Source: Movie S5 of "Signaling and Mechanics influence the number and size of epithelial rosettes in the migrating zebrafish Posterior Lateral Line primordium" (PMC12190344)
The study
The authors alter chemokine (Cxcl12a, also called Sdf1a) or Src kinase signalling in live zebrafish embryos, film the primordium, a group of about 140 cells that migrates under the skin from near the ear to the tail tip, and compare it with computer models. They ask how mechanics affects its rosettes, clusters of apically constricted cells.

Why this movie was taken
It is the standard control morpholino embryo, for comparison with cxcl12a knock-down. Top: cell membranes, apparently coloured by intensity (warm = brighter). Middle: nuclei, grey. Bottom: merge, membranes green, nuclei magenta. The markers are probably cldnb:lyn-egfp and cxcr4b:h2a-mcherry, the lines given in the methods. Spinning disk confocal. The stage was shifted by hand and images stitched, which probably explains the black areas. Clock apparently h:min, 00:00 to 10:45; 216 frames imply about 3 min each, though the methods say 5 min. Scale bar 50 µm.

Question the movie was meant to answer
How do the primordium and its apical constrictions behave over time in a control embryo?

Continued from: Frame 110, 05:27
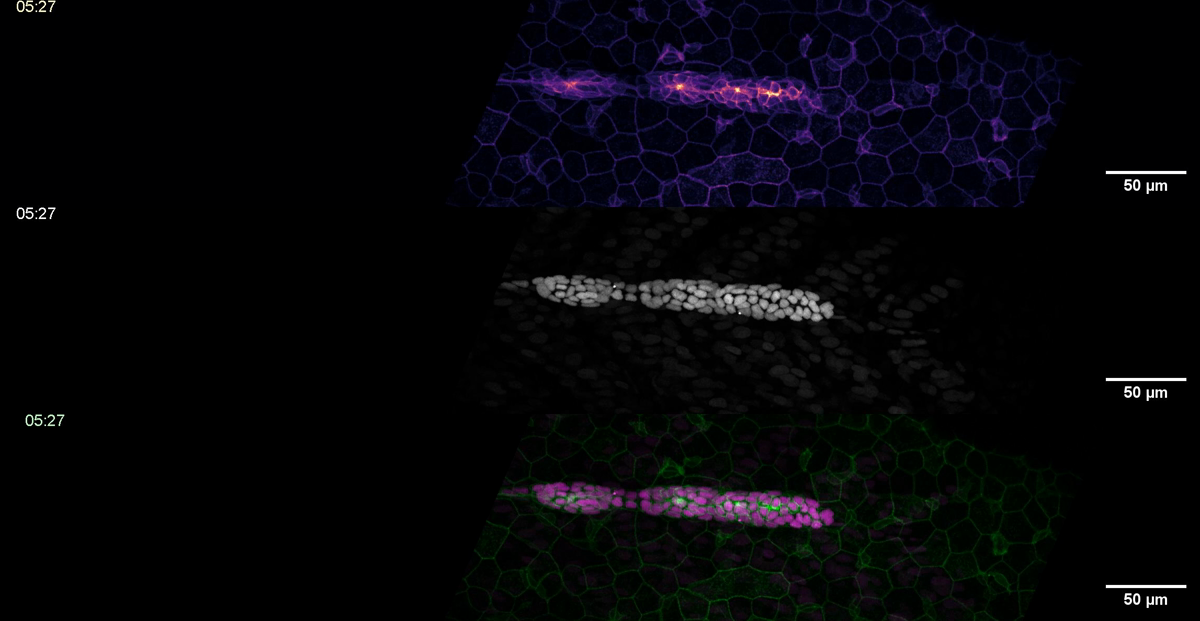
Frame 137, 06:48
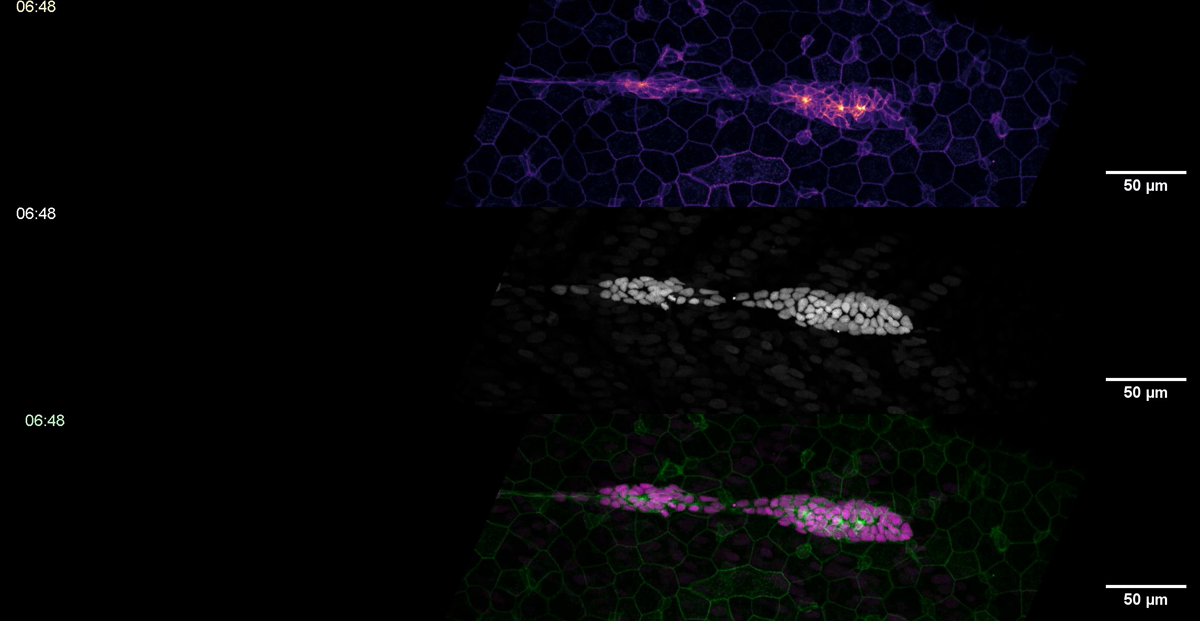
The primordium's followers are now closing on a slowed front, confirming the catch-up suspected at 05:27. Over 81 min the third rosette centre advances about 78 µm but the tip only 49 µm, so their separation falls from about 95 to 66 µm while the front group widens and its foci crowd together. The tip crawls at roughly 0.5 µm/min until 06:21, then nears 0.9 as the third centre slows and the front starts to lengthen again. Probably leader traction faltered while followers kept crawling; elastic recoil alone seems less likely over so long an advance.

The second rosette keeps moving at about 0.55 µm/min, so it is lagging but not yet deposited. Its gap from the third centre opens from about 68 to 101 µm, drawing the neck into single-file nuclei.

Cells divide in a burst throughout the stretched and compressed regions alike. Chromatin plates split in the second rosette's rear at 06:06, beside the third centre at 06:24, at the second rosette's leading edge at 06:33 and on the front group's lower flank at 06:39. A cell in the neck also divides around 06:24, and its daughters join the single file, so division as well as stretching probably supplies interneuromast cells. The established apical centres persist, so constriction tolerates both division and compression.

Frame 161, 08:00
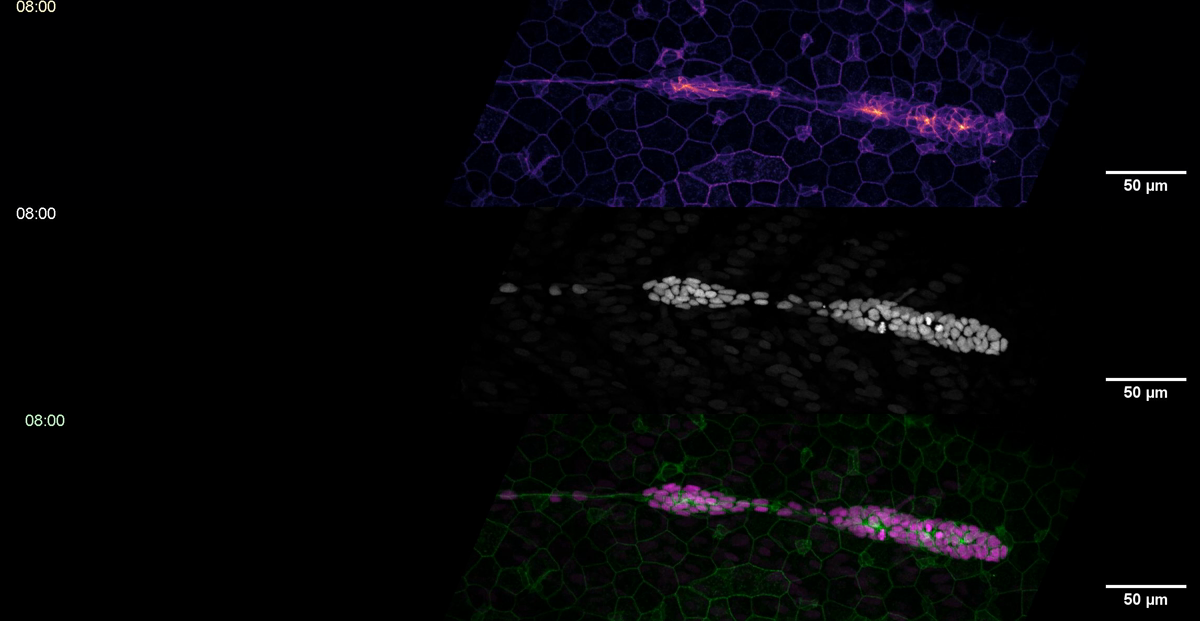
The primordium's leaders have regained the lead, so the crowded front relaxes and stretches. The tip advances about 60 µm in 72 min, peaking near 1.1 µm/min around 07:15-07:25 before slowing again, while the third rosette centre gains about 45 µm. Their separation recovers from about 67 to 86 µm by 07:45, then eases to about 81. The catch-up seen before 06:48 was therefore a reversible swing, probably because leader traction varies while adhesion keeps the group together.

As the front slims, its three foci spread from roughly 23 and 12 µm apart to 32 and 22 µm and become distinct centres. Lengthening probably separates rosettes already assembled, although continued constriction could sharpen them too.

The second rosette slows to about 0.2 µm/min by the end, and its neck draws out further (gap about 101 to 120 µm). It still creeps forward, so its deposition is advanced but incomplete, and its apical focus persists.

From about 07:21, chromatin condenses in several front-group cells, and some complete division. Beside the centre ahead of the third, one plate splits at 07:54, leaving two sister chromatin masses by 08:00; beside the third centre another cell is still at metaphase. Both foci remain intact.

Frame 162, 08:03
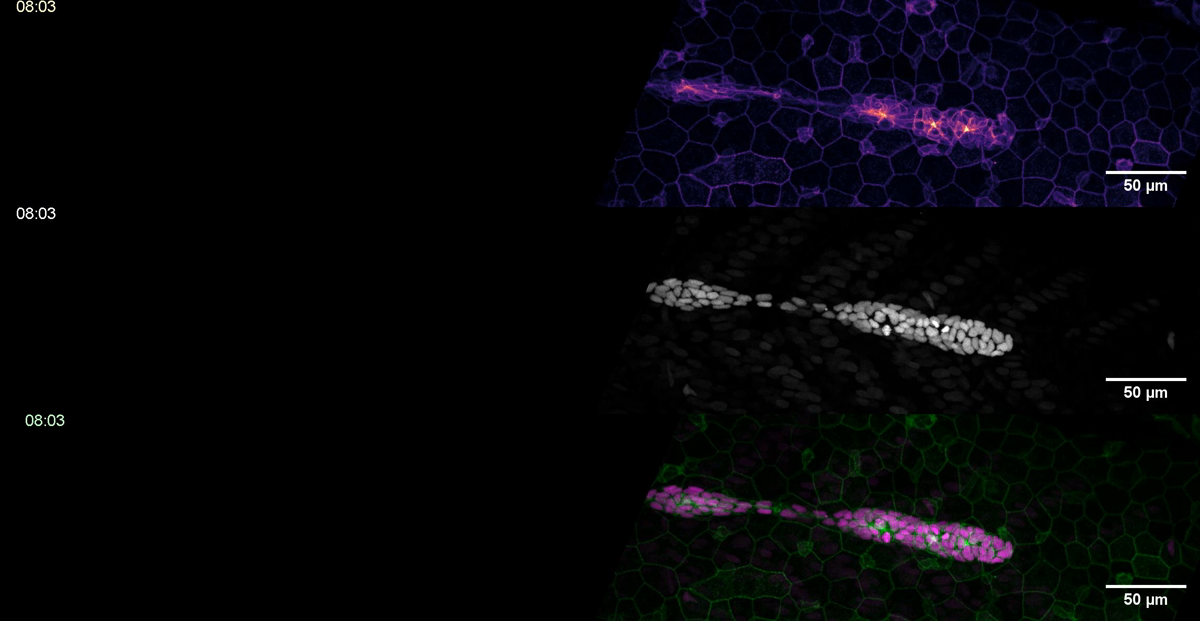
The primordium is still advancing as one body. Past stationary skin cells, the tip and the three migrating rosette centres each move about 2.5-3 µm, so leaders and followers neither separate nor close up. The stage was moved here, so only relative displacements are reliable, and this single step shows no new change in the balance between them.

The second rosette creeps less than 1 µm, so its neck lengthens by about 2 µm, as expected while it loses motility.

All apical centres stay compact beside dividing cells. The three condensed chromatin masses travel with their neighbours. The two lying close together are the sisters of the plate that split at 07:54; they hold about 7-8 µm apart, as expected late in mitosis once spindle elongation is over. The third, beside the third rosette centre, is still a single plate.

A slender nucleus beside the group appears about 13 µm farther tailward and reoriented; if it is the same cell, it is probably a migrating leukocyte.

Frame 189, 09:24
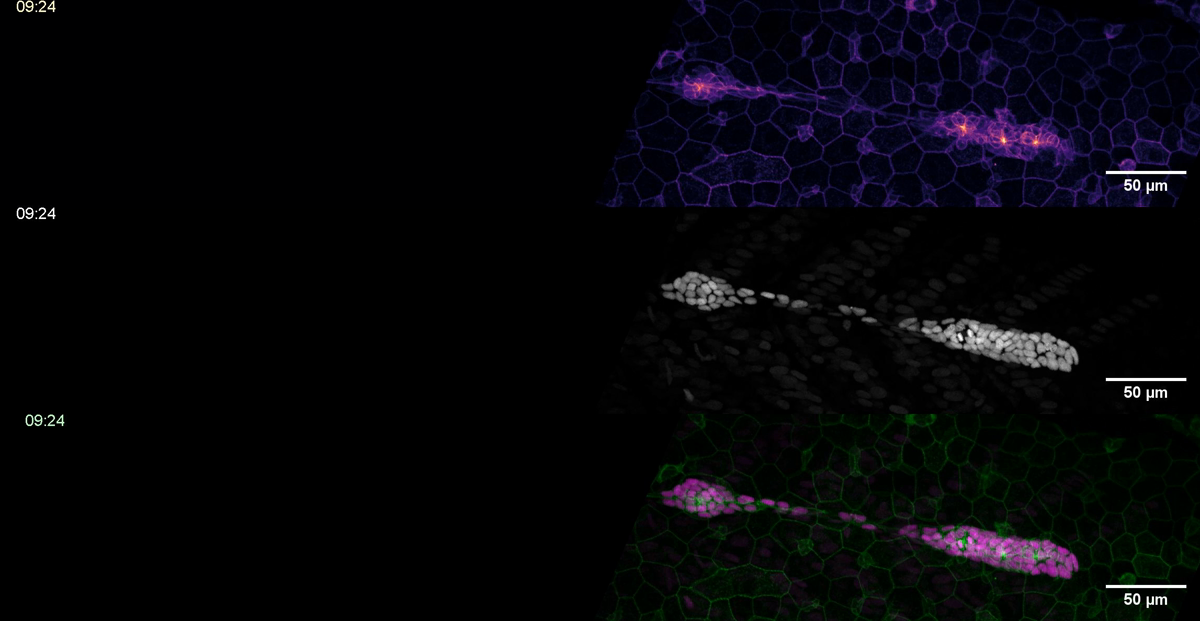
The primordium has now essentially deposited its second rosette and continues toward the tail. That rosette creeps about 8 µm, nearly all before 08:45, then stays put while its elongated cells gather into a rounded cluster around a persistent apical focus. Its link to the third centre stretches from about 123 to 165 µm, spreading single-file nuclei along a thin membrane strand. Losing motility probably lets its cells round up instead of being drawn along.

The migrating group goes through another catch-up. Leaders and followers keep pace until about 08:30, the tip's lead over the third centre holding near 82 µm. The tip then slows to about 0.45 µm/min while the third centre keeps above 0.6 until about 09:00, and the lead falls to about 72 µm. Most of this compression falls between the third centre and the next, whose spacing shrinks from about 32 to 25 µm. All three foci persist.

The division beside the third centre completes, its plate splitting at 08:06 and the chromatin of both daughters fading by 08:18. More follow close by: a cell on the flank splits by 09:03, and another plate, present from about 09:03, gives two parallel bars at 09:18. The nearby apical focus stays intact.

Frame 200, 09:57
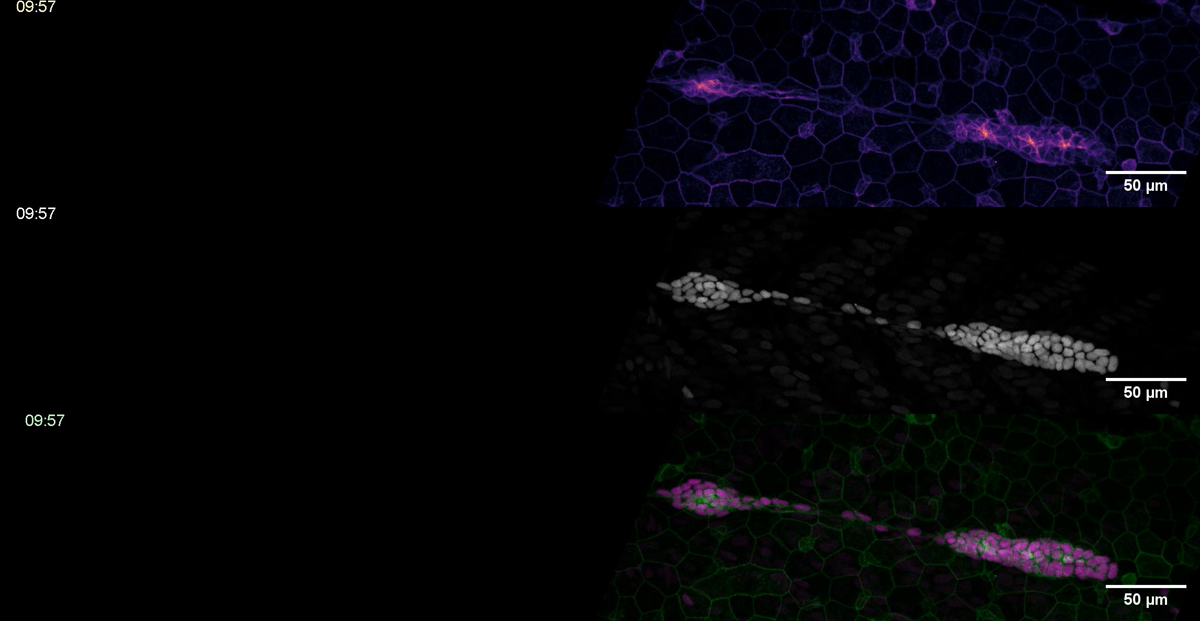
The primordium's leaders have taken over again, ending the catch-up and stretching the front group. The tip advances about 25 µm in 33 min, rising from roughly 0.4 to about 1 µm/min after 09:40, while the third rosette centre gains only about 14 µm. Their separation grows from about 72 to 82 µm, and the third centre's spacing from the next recovers from about 25 to 29 µm. Leader traction probably strengthened, re-extending the tissue that followers had compressed.

Meanwhile the group sheds cells from its rear. A nucleus at its trailing edge nearly stops as the body moves on, joining the single-file chain as a probable interneuromast cell. The second rosette shifts no more than about 1 µm, so it remains deposited.

All apical foci persist. They look dimmer at 09:57, including the deposited one, but skin-cell borders and nuclei dim with them in the same frames, so this is a change in imaging and gives no sign of relaxed constriction. The paired chromatin bars beside the third centre fade by about 09:36, consistent with completed division.

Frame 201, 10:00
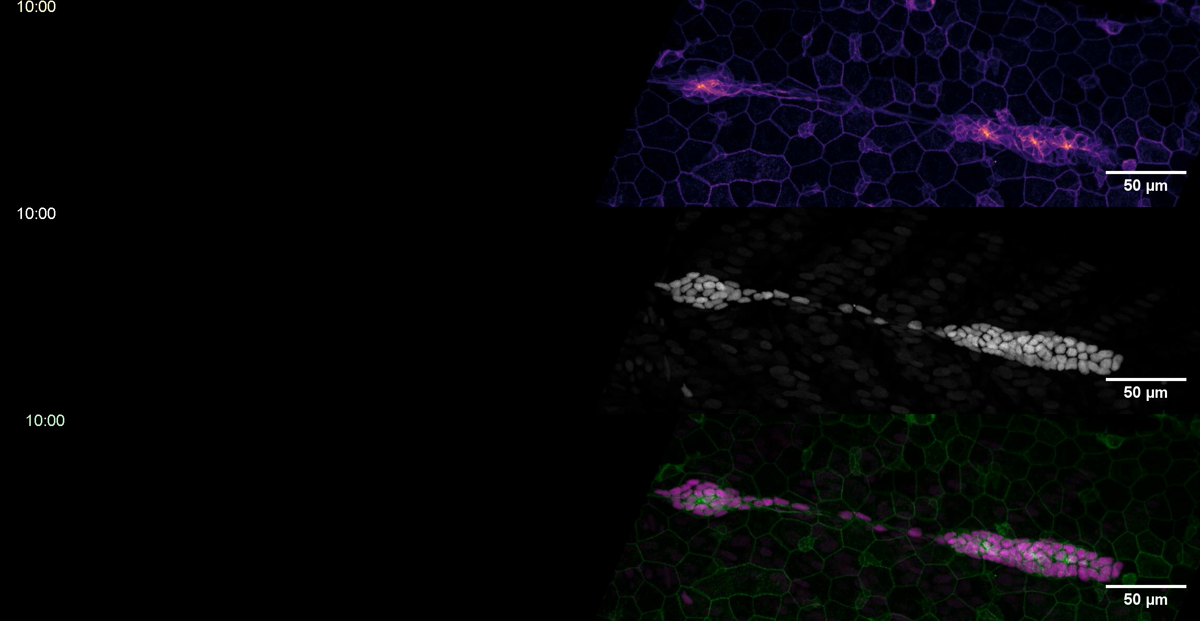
The primordium's leaders keep pulling ahead, so the re-extension that began around 09:40 continues at about the same pace. The tip gains roughly 3 µm in 3 min (about 1 µm/min) past stationary skin cells. The two front rosette centres move only about 1-2 µm, and the third centre and the trailing edge less than 1 µm. The stretch therefore runs through the whole group, as expected if leader traction is passed back through adhering cells, though one interval cannot separate this from uneven crawling. The nuclei in the trailing chain and the deposited second rosette barely shift, so the neck hardly lengthens.

All three apical centres look brighter and more star-like again, and so do the deposited rosette and the skin-cell borders. Such a shared recovery favours a focus or signal change as the cause of the dimming at 09:57, rather than relaxed constriction. No new division or rosette is evident.

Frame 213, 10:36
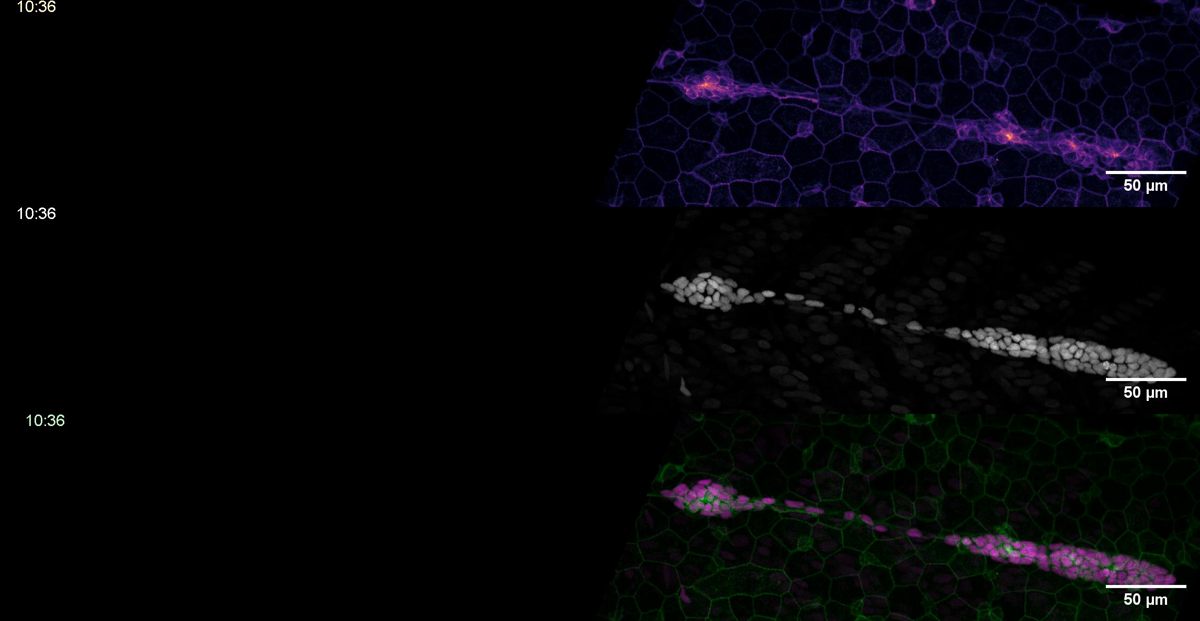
The primordium is now starting to separate its third rosette while its leaders keep pulling ahead. Over 36 min the tip advances about 33 µm, easing from roughly 1.0 to 0.8 µm/min, but the third centre gains only about 14 µm and the trailing edge almost none. The third centre's gap from the next opens from about 30 to 40 µm, mostly after 10:18, and a cleft appears between their nuclei by 10:36. This resembles the waist that preceded the second rosette's separation, so followers are probably losing motility again, although this widening could still reverse, as earlier stretches did.

The two front centres also spread, from about 21 to 26 µm apart, so stretch runs through the whole group. All three foci persist, the third most strongly, so its constriction outlasts its slowing.

Near the middle centre, chromatin forms a bar by 10:12 and appears as two separate bars by 10:18, probably a dividing cell. From 10:15 a cell farther forward carries clumped, bright chromatin, probably entering mitosis, though no clear plate or daughters appear and a dying cell is possible. The deposited second rosette stays put.

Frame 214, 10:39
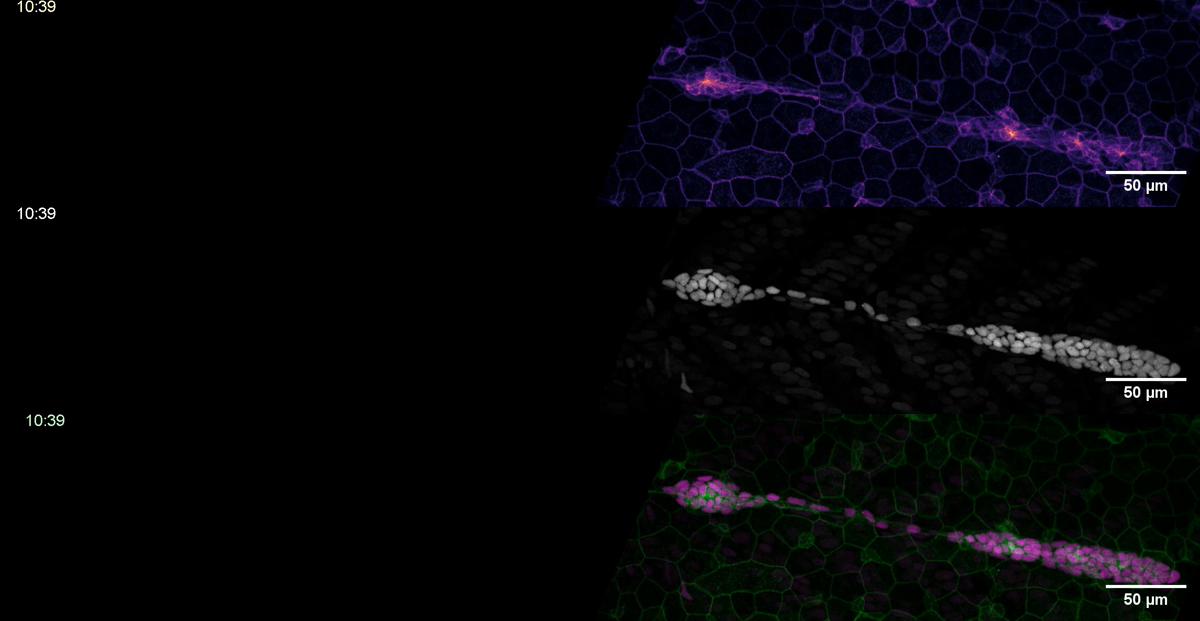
The primordium's leaders keep drawing ahead and the third rosette still moves with them, but more slowly, so its separation is progressing without being complete. Relative to the skin cells, the tip and the two front centres each advance about 2-3 µm in 3 min (near 0.9 µm/min), but the third centre moves only about 1.5 µm. Its gap from the next centre edges up from about 39 to 41 µm. The cleft between them persists, yet dim nuclei still bridge it, so followers probably remain adhered while losing motility.

The trailing edge also moves up about 2 µm while the nearest chain nucleus stays put. The rear has therefore not stopped, and the link behind it lengthens slightly. The deposited second rosette keeps its place and its apical focus.

All three migrating foci persist. The clumped chromatin near the front centre is no longer distinct, and no clear plate or daughters replace it, so whether that cell was dividing or dying stays open.

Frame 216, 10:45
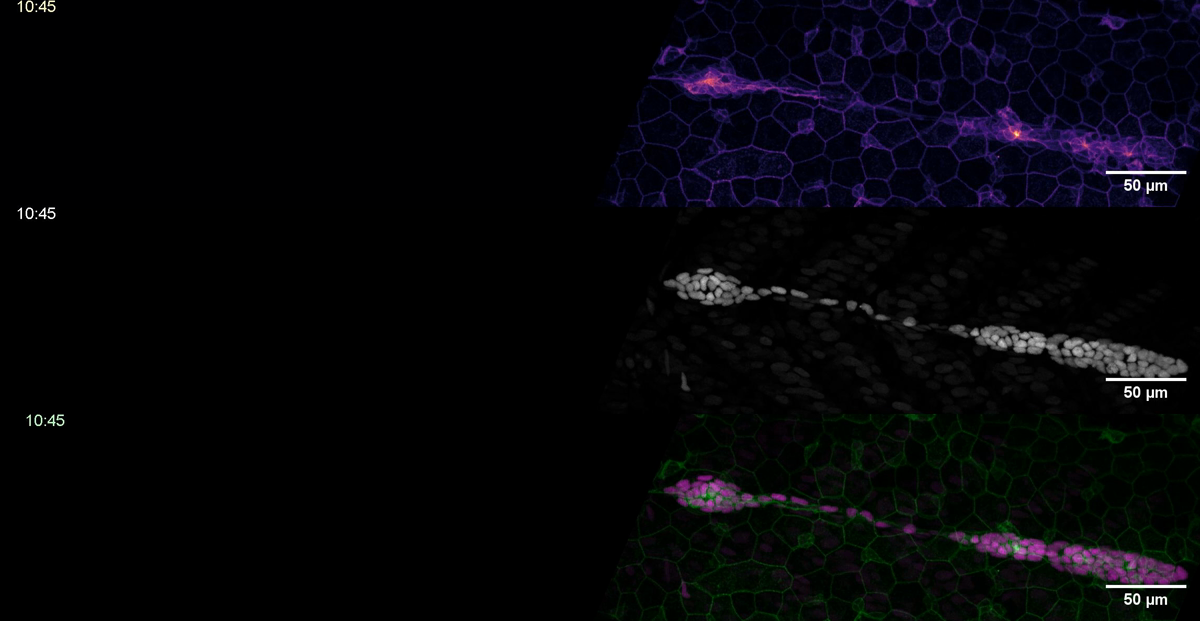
The primordium ends the recording still migrating, with its third rosette partly separated but not deposited. In 6 min the tip and the next rosette centre each gain about 4-5 µm (near 0.75 µm/min), while the third centre gains only about 3 µm. Its gap from the next centre therefore edges up from about 41 to 43 µm. The cleft looks slightly clearer, yet dim nuclei still bridge it. The followers probably remain adhered while their motility declines.

Behind the group, some nuclei in the chain slide a few micrometres tailward, while the foremost shifts back about 3 µm as the trailing edge moves up 1-2 µm. This mixed motion suggests that interneuromast cells settle individually, by crawling or local recoil, rather than being dragged as one cord.

The third apical centre remains compact and the deposited second keeps a focus. In this control, apical centres persist through speed swings, stretch, nearby divisions and, for the second rosette, deposition, the baseline for judging cxcl12a knock-down.

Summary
The primordium migrates as one adherent group, probably following Cxcl12a along the horizontal myoseptum. Its tip advances about 570 µm in 10 h 45 min, averaging 0.9 µm/min. Advance is uneven: leaders draw the group out (01:33-03:30, most strongly 04:06-05:24, then 06:30-07:45 and 09:30-10:45), and between these phases followers catch up (00:30-01:30, slightly 03:30-04:03, 05:27-06:30, 08:30-09:24).

The group assembles rosettes toward its front and sheds them from its rear. Two rear apical centres are clear by 01:21. The frontal membrane network resolves into a third centre by 02:54 and two more foci by 05:24, distinct by 08:00. The first rosette slows, gains a neck by 03:30-04:03 and is nearly stationary from about 04:10. The second slows from about 05:00 and stops near 08:45. The third begins separating after 10:18 but remains attached at the end. Single-file cells, probably interneuromast cells, link successive rosettes. Rear followers probably lose motility while leaders pull on. Divisions recur along the whole group, including the neck (06:24), and add cells.

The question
The movie answers partly. It clearly shows steady net migration with speed swings and sequential deposition (04:03, 05:27, 09:57, 10:45). Apical centres appear successively toward the front and persist through stretch, compression and slowing; the second's focus persists after deposition. The first keeps its focus for more than an hour after stopping; its later fate is unknown because it leaves view.

Constriction is inferred from converging membranes. Without apical outlines or a myosin marker, its strength cannot be measured. Foci, skin borders and nuclei all dim at 09:57 and recover at 10:00, so imaging alone can change a focus's brightness. Nor can one control embryo show how chemokine-driven forces affect constriction; that requires the knock-down comparison.

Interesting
1. Leaders and followers alternate in speed. The tip's lead over the third centre swings from about 63 µm (04:03) to 96 (05:24), 61 (06:30), 86 (07:45), 72 (09:24) and 106 (10:45). Leader traction may fluctuate while followers keep crawling; trailing cells are known to extend their own lamellipodia (PMC7688310). The swings are fairly certain, their cause and regularity are not. Track tip and rosette speeds in many embryos, image protrusions of leaders and followers, and laser-cut the group during each phase to measure recoil.

2. The link to the deposited first rosette lengthens from about 87 to 137 µm (04:09-05:24) while the tip holds about 1.2 µm/min. The link may bear little tension, or its cells may crawl, rearrange and divide. Confidence in the stretch is high, in low tension modest. Cut the link and measure recoil and tip speed.

3. Cells divide beside apical centres, including repeatedly in the second rosette (03:45-03:57, 04:09-04:15, 05:09-05:24) and beside the third (06:24, 08:06, 09:18), yet the foci persist. Some round out of the flank to divide and their daughters rejoin (01:15-01:30, 04:09-04:27). Neighbours may hold the apex while one cell rounds up. Confidence in the divisions is high, in the mechanism modest, because projection hides depth. Image myosin and ZO-1 in three dimensions through division, and compare embryos with division blocked.

